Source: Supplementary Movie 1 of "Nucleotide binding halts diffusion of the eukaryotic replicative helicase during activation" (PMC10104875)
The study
The authors assemble the replicative helicase CMG (Cdc45/Mcm2-7/GINS) from purified budding yeast (Saccharomyces cerevisiae) proteins on linear DNA of about 24 kb carrying one ARS1 replication origin. They then image single DNA molecules to study how CMG behaves under different nucleotide conditions. There are no cells in the movie.

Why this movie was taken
It is the example for the condition with ATP; the buffer also contains the proteins RPA and Mcm10. CMG was assembled and activated in bulk for 15 min before imaging. One DNA molecule is held horizontally between two optically trapped polystyrene beads at 2 pN, without flow. The DNA is unlabelled. Green is LD555 dye on Cdc45, a CMG subunit; a diffraction-limited spot can contain one or more CMGs, and the dye can photobleach. Single panel, 2D confocal scans covering the DNA and the edges of both beads (methods: 160 × 18 pixels of 50 nm). The printed clock runs from 0 to 1125 s over 76 frames, about 15 s apart (the methods give 5 s per frame; the difference is unexplained). Scale bar 500 nm.

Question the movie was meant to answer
How do fluorescent CMG spots behave on the DNA over time when ATP is present?

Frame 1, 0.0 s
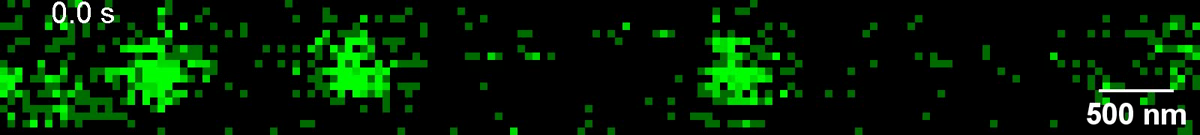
The system is the eukaryotic replicative helicase, rebuilt from purified yeast proteins on a single DNA of about 24 kb with one ARS1 origin. From other work, Mcm2-7 rings are loaded in head-to-head pairs around duplex DNA, and Cdc45 and GINS then join each ring to form CMG. On activation, with Mcm10's help, each CMG comes to encircle one strand and uses ATP hydrolysis to move 3'-to-5' along it, so sister helicases unwind outward in opposite directions. RPA coats the exposed single strands. There is no DNA synthesis to follow here, so LD555 on Cdc45 reports only where CMG is. The experiment asks whether, with ATP, these complexes travel, stay put or leave.

At the start, Cdc45 is concentrated in three separate spots along the unlabelled DNA: one near the left bead, a second about 1.3 µm further in, and a third about 2.5 µm beyond that. The stretch toward the right bead is nearly empty. With only one ARS1, not all three can sit at the origin; some CMG probably moved during the 15 min in bulk or assembled elsewhere. Each spot may hold more than one CMG, and a single frame cannot show whether any is unwinding.

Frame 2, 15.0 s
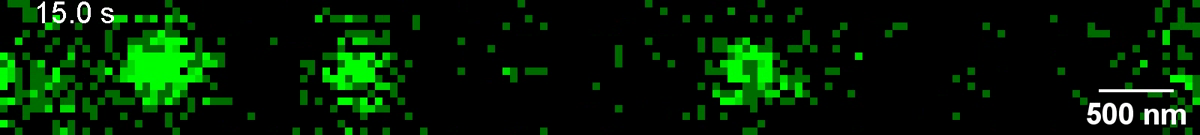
All three CMG-containing spots stay bound to the DNA, and none has clearly travelled in these 15 s. The two nearest the left bead keep their places. The third spot's centre may lie about 100 nm, or two pixels, closer to the right bead, but DNA fluctuations at 2 pN and the few photons collected from each spot could account for much of that. Its patchy shape in this frame does not show sister helicases separating, because the patches are smaller than the optical resolution.

Little displacement is what slow unwinding would predict. Purified yeast CMG in other assays moves at roughly several to ten base pairs per second, so 15 s would carry it about 50 nm at most, one pixel. A true 100 nm shift, about 300 bp, would be rather fast for unwinding and could instead be sliding on duplex DNA. Only continued movement in one direction would favour ATP-driven translocation; back-and-forth steps would favour diffusion.

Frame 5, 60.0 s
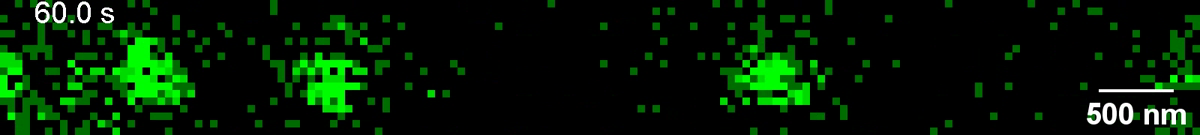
The CMG complexes now show the first signs of directed travel, in divergent directions. Over 45 s the second spot shifts steadily about 170 nm toward the left bead, while the third shifts about 130 nm toward the right bead, continuing the small displacement suspected earlier. The spot nearest the left bead moves perhaps 80 nm toward it, less convincingly. Because the spots move apart while the bead edges hold still, drift of the whole DNA cannot explain this.

At roughly 0.3 nm per base pair, the second and third spots cover about 9–13 bp per second, near the rates known for purified yeast CMG. These two spots probably contain helicases translocating with ATP in opposite directions, as outward-moving sisters would, though nothing here proves they came from the same origin. The shifts are only three or four pixels, so biased-looking diffusion remains possible. All three spots stay bound; the first looks somewhat weaker, within the photon noise.

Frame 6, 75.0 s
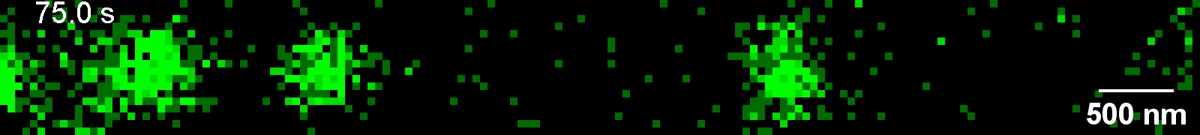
The third CMG spot continues toward the right bead, while the other two barely change. Its centre advances by perhaps one to two pixels (50–80 nm) in 15 s, in the same direction as before. That persistence modestly favours ATP-driven translocation over diffusion, since a freely sliding complex should often step back. The second spot shifts at most about one pixel toward the left bead, which fits slow unwinding but is within the localisation error.

The spot nearest the left bead does not extend its earlier shift and may sit slightly back from it, so that movement was probably noise; its CMG could be stalled, inactive or simply too slow to resolve. It is also bright again, so its apparent weakening at 60 s was photon noise rather than bleaching or loss of Cdc45. All three spots remain bound, as expected for rings encircling DNA, and none has visibly split into separate sisters.

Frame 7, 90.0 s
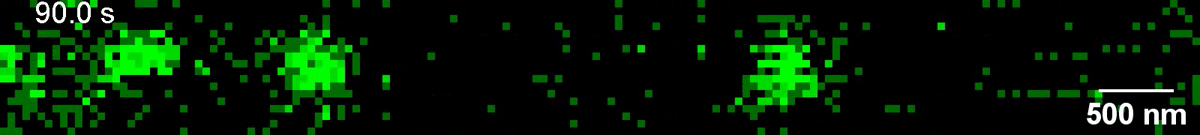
The CMG spot nearest the left bead probably loses its fluorescence partway through this scan. At 75 s Cdc45 gave a full, round spot, but now the first few scan lines carry strong signal and it then drops to near background from one line to the next. A confocal scan builds the image line by line, so if the lines ran in that order, the cut marks a moment in time rather than a change in the complex's shape. So abrupt a fall suggests a single LD555 dye, which probably bleached or blinked while CMG stayed on the DNA. Against this, the spot was brighter than the other two in most earlier scans, although glow from the nearby bead may add to it. If it carried two or more dyes, losing all of them at once would point instead to release of CMG or Cdc45. If the signal returns, blinking is the likely cause.

The second spot shifts about one pixel toward the left bead, extending its slow drift within the localisation error. The third makes no clear advance, so its progress is uneven or below resolution.

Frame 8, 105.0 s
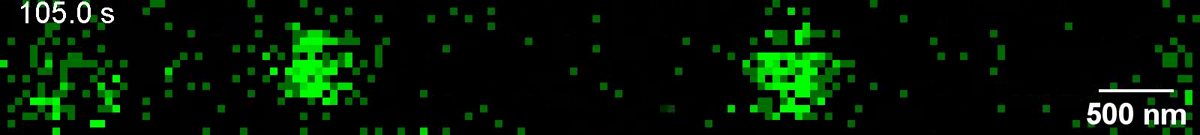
The CMG spot nearest the left bead has now lost its Cdc45 signal throughout the scan, supporting the earlier reading that it went dark abruptly during the 90 s scan. A separate bright signal at the outer edge of the left bead, present in every scan so far, has gone out as well, leaving only scattered counts between the bead and the dark site. That edge signal was probably labelled protein stuck to the bead, and its loss so close in time may be coincidence or may mean that something changed at this end of the DNA. No new spot appears elsewhere, so a long sliding jump to another visible position is unlikely. Because CMG encircles DNA and is known from other work to bind stably, bleaching or a longer blink of the first spot is somewhat more likely than release, but this dark frame cannot separate them.

The two other CMG spots stay bound and bright, so the loss was confined to the left end rather than a break in the DNA or a general loss of focus. The second holds its place, and the third is at most about one pixel closer to the right bead, too little to count as fresh travel.

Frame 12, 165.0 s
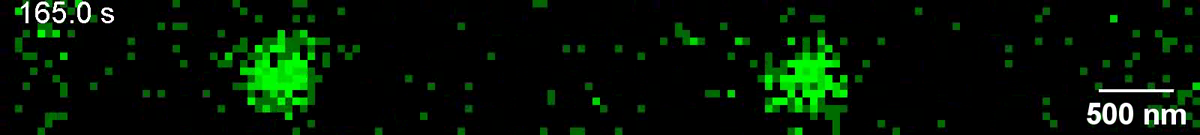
The second CMG spot now travels steadily toward the left bead, giving the clearest sign so far of processive helicase movement. Its Cdc45 signal steps the same way in each successive scan and moves about 220 nm in 60 s, roughly 12 bp per second if the DNA is about 0.3 nm per base pair. The third spot creeps about 100 nm toward the right bead, nearer 5 bp per second, with most of that early and little afterwards. Both rates are near those known for purified yeast CMG. The steady, one-way progress of the second spot makes free sliding less likely and probably reflects ATP-driven translocation. Unwinding is the usual outcome, but neither strand separation nor RPA is visible, and in other assays CMG with Mcm10 can also track along duplex DNA while encircling both strands (PMC6634965). Unequal rates suggest the two helicases work independently, as sisters can once apart.

The CMG site nearest the left bead stays dark throughout, and the diffuse glow between it and the bead also falls to background by 120 s. A brief blink of that CMG is now unlikely; bleaching and release both remain possible. The two moving spots keep their brightness, so labelled Cdc45 stays bound as they travel.

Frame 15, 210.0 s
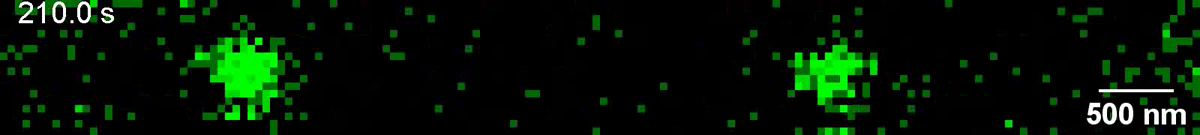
Both visible CMG spots are now travelling outward together, the second toward the left bead and the third toward the right. Over 45 s the second moves about 230 nm, stepping the same way in every scan, so at roughly 0.3 nm per base pair it covers about 17 bp per second, a little faster than before. The third barely moves for the first 15 s, then advances about 150 nm in the next 30 s. Having slowed earlier, it has resumed in its original direction, as expected of a helicase that paused or slowed while engaged with its track. Free diffusion would rarely keep one direction after such a delay.

The gap between them has grown to nearly 4 µm, from about 2.5 µm at the start. Opposite motion rules out simple drift of the DNA, and ATP-driven translocation is now the better reading for both. The site nearest the left bead stays dark; if an unlit CMG remains there, the second helicase is approaching it.

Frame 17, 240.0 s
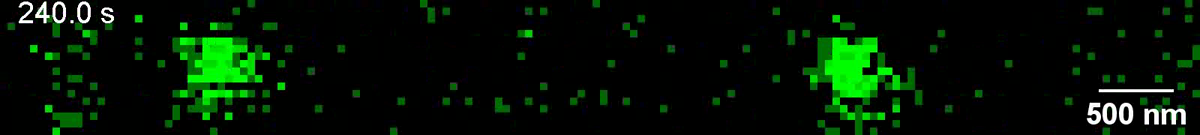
Both visible CMG complexes keep moving outward without a detectable pause, as helicases powered by ATP should. The second travels about 170 nm toward the left bead in 30 s, near 19 bp per second at roughly 0.3 nm per base pair. The third moves about 130 nm toward the right bead, near 14 bp per second, so its earlier pause or slowing was temporary. Each advances in both successive scans, and their separation reaches about 4.2 µm. Such sustained one-way travel strengthens the case for translocation over diffusion, though differences in rate between scans are within the localisation error.

The second spot's Cdc45 signal is patchier midway and then recovers, so this was photon noise or brief dye blinking, not loss of Cdc45. The site nearest the left bead remains dark. The second helicase is probably now within about half a micrometre of it and shows no slowing, but has not yet tested whether an unlit CMG remains there.

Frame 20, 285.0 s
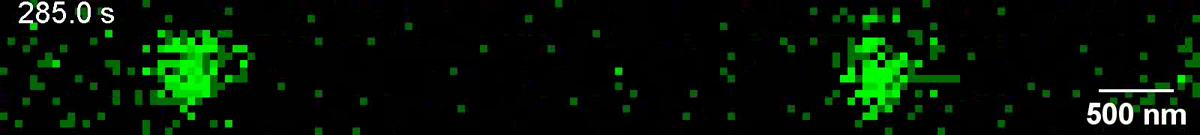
Both visible CMG complexes keep travelling outward, each by about 180 nm in 45 s, or roughly 14 bp per second at 0.3 nm per base pair. The second advances toward the left bead in every scan. The third creeps toward the right bead at first, and most of its advance comes in the last scan. Neither clearly steps back, so ATP-driven translocation remains the better reading, and their separation is now nearly 4.6 µm. The third complex's uneven pace may be brief slowing of the motor, but localisation error could produce much of it.

The second helicase is probably within about 0.3 µm of the dark site, close to the optical resolution. It moves a little slower than in the previous interval, but by too little to show that it has met an obstacle. Both spots keep roughly their usual brightness, with no abrupt drop, so nothing here indicates loss of Cdc45.

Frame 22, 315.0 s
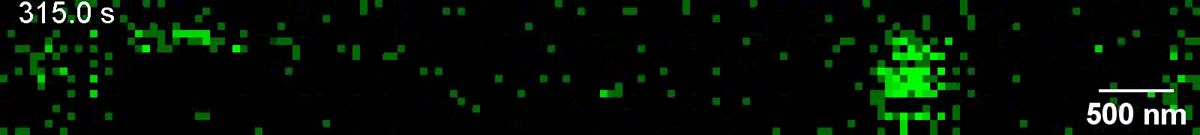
The second CMG complex keeps moving toward the left bead until its Cdc45 signal abruptly goes dark. It advances about 80 nm in the first 15 s. In the 315 s scan only the first few lines across it carry signal, then they fall to background, much as happened at the first site. A one-step loss suggests that a single LD555 dye, or very few, lit this spot. Bleaching or a long blink is most likely. The complex was close to the dark site, so release on meeting an unlit CMG is possible, but it showed no clear stall beforehand. If the signal stays off, blinking becomes less likely.

The third complex travels about 200 nm toward the right bead, roughly 20 bp per second at 0.3 nm per base pair, faster than before but with considerable localisation error. Its signal drops out for about one scan line and then returns, probably a dye blink, which suggests few dyes here too. Its uninterrupted progress shows that the DNA is intact and in focus.

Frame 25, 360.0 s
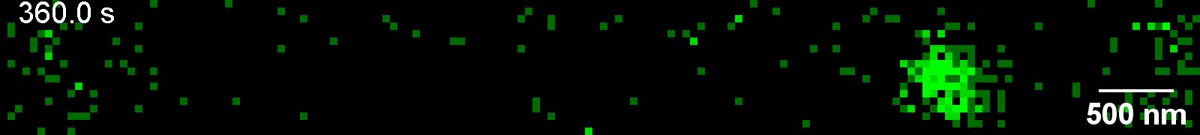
The remaining visible CMG complex keeps travelling toward the right bead, as expected of a processive helicase powered by ATP. It advances about 240 nm in 45 s, roughly 18 bp per second at 0.3 nm per base pair, slowly in the first scan and faster in the next two. Since the first frame it has covered about 1.4 µm, or more than 4.5 kb, with no clear backward step in any scan, which diffusion would rarely produce. The opposing spot is no longer there as a check against drift, but the bead edges hold still. Its Cdc45 signal is full in each scan, so the brief dropout at 315 s was probably a blink.

The second CMG complex stays dark in three successive scans, and no spot reappears elsewhere on the DNA. A brief blink is now unlikely. Bleaching is the simplest explanation, leaving a helicase that may still be moving unseen, but release remains possible.

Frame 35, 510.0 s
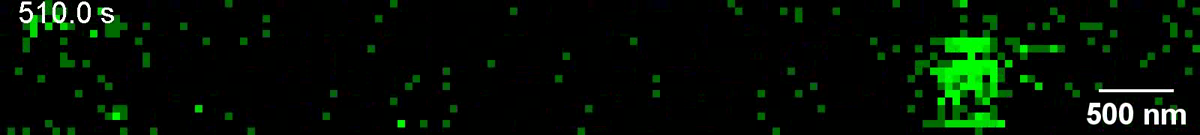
The remaining visible CMG complex pauses for roughly 100 s, then resumes travel toward the right bead. From 360 to about 465 s its Cdc45 signal stays within about one pixel of the same place, although unbroken travel at the earlier rate would have carried it about 0.5 µm. By 510 s it has advanced a further 130 nm or so, near 10 bp per second at 0.3 nm per base pair. This pause is much longer than its earlier ones and well beyond localisation error. CMG did not wander while stopped, so it probably kept a firm hold on its strand rather than sliding freely on duplex DNA. The cause is not visible. In other assays, with fly CMG, the helicase stalls when the parental duplex enters its central channel; reannealing of the strands can push it back and free it, and protein on the excluded strand, such as RPA, helps prevent the stall (PMC7382467).

Cdc45 stays bound throughout, with no lasting loss of signal. A flash at the left bead at 405 s lasts one scan line and is wider than a focused spot, so it more likely comes from labelled protein on or near the bead than from recovery of a dark CMG.

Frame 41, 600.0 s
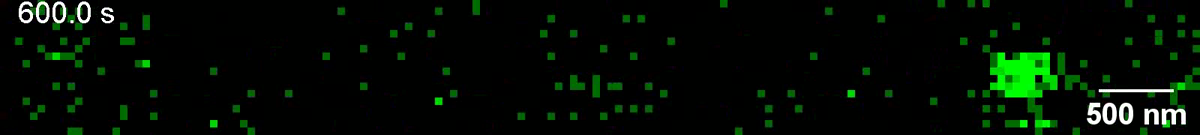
The remaining visible CMG complex keeps travelling toward the right bead, so the long pause did not inactivate it. It covers about 350 nm in 90 s, roughly 13 bp per second at 0.3 nm per base pair. Progress is uneven: a small advance, then about 30 s of slower movement, then some 250 nm in the last 45 s, near 18 bp per second. The final step looks fastest, but localisation error is too large to call that a true acceleration. With no clear backward step, the pattern fits an ATP-driven motor that slows and restarts while engaged with its strand. Its total advance is now about 1.9 µm, or more than 6 kb.

In the 600 s scan the Cdc45 signal fills only a few lines and is cut off sharply. LD555 probably blinked, as some signal returns in the last lines, so nothing yet indicates loss of Cdc45. The other two sites stay dark, leaving bleaching and release unresolved.

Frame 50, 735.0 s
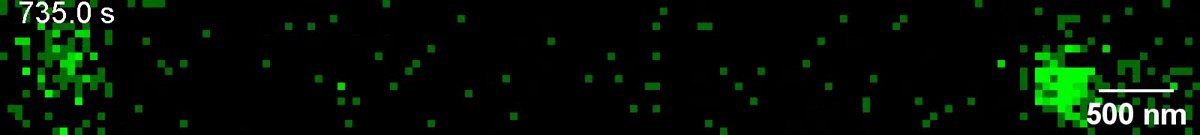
The remaining visible CMG complex finishes a fast run and then pauses again, still bound to the DNA. It advances about 300 nm toward the right bead in the first 45 s, roughly 20 bp per second, matching the end of the previous interval, so that quicker phase was probably real. From 645 to 735 s it stays within about one or two pixels of the same place, whereas unbroken travel would have added several hundred nanometres. This resembles the earlier 100 s pause, with CMG probably still engaged with its strand. It is now close to the bead, however, so an obstacle near the tethered DNA end is also possible; renewed movement would favour a pause. Cdc45 stays bound, with no lasting loss of signal.

Diffuse signal appears at the left bead, faintly from 690 s and clearly at 720 and 735 s. It is wider and weaker than a single spot and lies about half a micrometre beyond the first dark site, so it is probably labelled protein on or near the bead. An unseen CMG arriving there and regaining fluorescence is less likely but not excluded.

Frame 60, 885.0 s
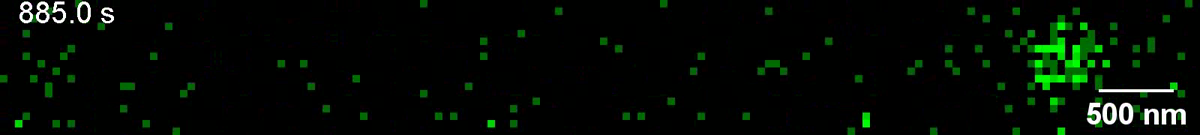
The remaining visible CMG complex has stopped near the right bead but stays bound. From 735 to 885 s its Cdc45 signal holds within about one pixel, whereas travel at its earlier 13–20 bp per second would have added about 600–900 nm. Counting from 645 s, the stop lasts roughly 240 s, more than twice the earlier long pause. The helicase may have reached a barrier near the tethered DNA end, or stuck to the bead; a very long pause or lost activity remains possible. It has not slid back. At 885 s its signal falls abruptly to about half its usual level, which could be partial bleaching, blinking within the scan or a shift out of focus.

At the left bead, the diffuse signal flares in a few scan lines between 825 and 855 s, then cuts off sharply and is gone by 870 s. Such sudden switching suggests a few emitters, perhaps just one, out of focus on the bead. Its identity remains unknown.

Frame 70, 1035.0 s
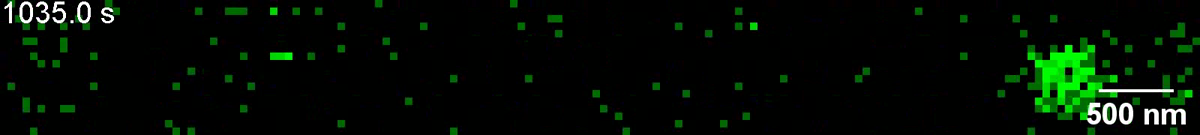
The remaining visible CMG complex is still stopped near the right bead and still bound. Counting from 645 s, the stop now lasts about 390 s, nearly four times the first long pause. Its Cdc45 signal stays within about one pixel of the same place, apart from a shift of somewhat under 100 nm toward the bead at 990 s that is gone by the next scan, so it was not travel. Failure to restart makes an ordinary pause less likely and favours a barrier near the tethered DNA end or contact with the bead, though lost activity cannot be ruled out. A halted CMG that neither slides back nor falls off fits a ring still encircling DNA, but sticking to the bead would also hold it.

The signal rises and dips from scan to scan but stays, on average, about a third dimmer than before 885 s. Some scan lines across the spot drop to background, which suggests an LD555 dye that now blinks more often; partial bleaching or a slight loss of focus could also contribute. Brief one-line flashes elsewhere do not persist and are probably passing labelled protein; the dark sites stay dark.

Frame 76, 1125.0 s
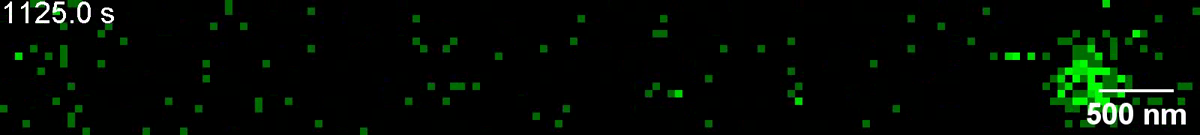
The remaining visible CMG complex makes one more shift toward the right bead, then stops again, still bound. Its Cdc45 signal moves nearly 200 nm between 1035 and 1050 s and holds there within about one pixel to the end, unlike the 990 s shift, which reversed. This weakens the earlier reading of a fixed barrier or firm sticking to the bead: the complex still had room to move after roughly 390 s.

If this was unwinding, that shift in 15 s means about 40 bp per second, faster than its earlier runs. A short burst is possible, but one step cannot exclude a slip along DNA or a shift of the bead contact or tether, so it does not prove that ATP-driven travel resumed.

The signal stays at its reduced level without vanishing, and the dark sites do not recover. Over the movie this CMG advanced about 2.3 µm, or nearly 8 kb, in runs and pauses without lasting backtracking, supporting processive translocation, with unwinding itself inferred.

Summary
CMG, the yeast replicative helicase, encircles DNA and, from other work, uses ATP hydrolysis to move along one strand and separate the two. Here Cdc45 marks CMG on a single DNA; unwinding itself is unseen. At 0 s, labelled CMG occupies three sites. The complex nearest the left bead shifts at most about 0.1 µm toward it and goes dark during the 90 s scan; a separate signal at the left bead's edge goes out by 105 s. The other two travel apart. The second moves about 1.1 µm toward the left bead by 285 s, averaging roughly 13 bp per second at 0.3 nm per base pair, then goes dark abruptly at 315 s. Bleaching probably explains both losses, but release is possible. The third moves toward the right bead at a similar average rate, pausing from about 360 to 465 s, resuming, and stopping from 645 s. It dims by about a third from 885 s, shifts once more between 1035 and 1050 s and remains bound at 1125 s. It advances about 1.9 µm by 600 s and 2.3 µm overall. All rates rest on the printed clock.

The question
With ATP, CMG stays bound for minutes and can travel micrometres in one direction, in runs broken by pauses. The movie shows this clearly for two of three complexes. The frames at 0, 90 and 285 s show them moving apart, which excludes simple DNA drift; those at 600 and 1125 s show the third continuing alone. During their runs almost every step goes the same way, and the mean-square displacement rises nearly fourfold each time the interval doubles, the signature of directed motion. In the study's companion movie without ATP, the CMG spot instead wanders back and forth over about a micrometre. The first complex shows that not every CMG visibly travels far before its signal ends. The answer is partial on mechanism: one-way motion favours ATP-driven translocation over diffusion, but neither strand separation nor RPA is visible, and CMG with Mcm10 can also track on duplex DNA (PMC6634965). Nor can the movie give CMG's lifetime on DNA, because bleaching and release look alike.

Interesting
The third CMG pauses for about 100 s, then continues in its original direction. It probably keeps hold of its strand. One possible cause is duplex DNA entering its central channel, which stalls fly CMG and is relieved by reannealing (PMC7382467). I am confident of the pause, not the cause. Varying tension, RPA and DNA sequence would test this.

The second and third CMGs may be sisters from one origin. Their combined speed would open the initial 2.5 µm gap in roughly 5–6 min, within the 15 min bulk reaction. In another companion movie with ATP, one spot does split into two that move apart. For this DNA it is still a guess, since pauses and separate loading sites are ignored. Mapping ARS1 on each tethered DNA and imaging from activation would test it.

The third CMG stops near the right bead for about 390 s, then shifts nearly 200 nm. A DNA-end barrier, bead contact or inactivity could halt it, and the shift could be a slip. The stop is clear, its cause is not. Longer DNA, with a fixed fluorescent mark near the bead, would separate CMG movement from tether movement.

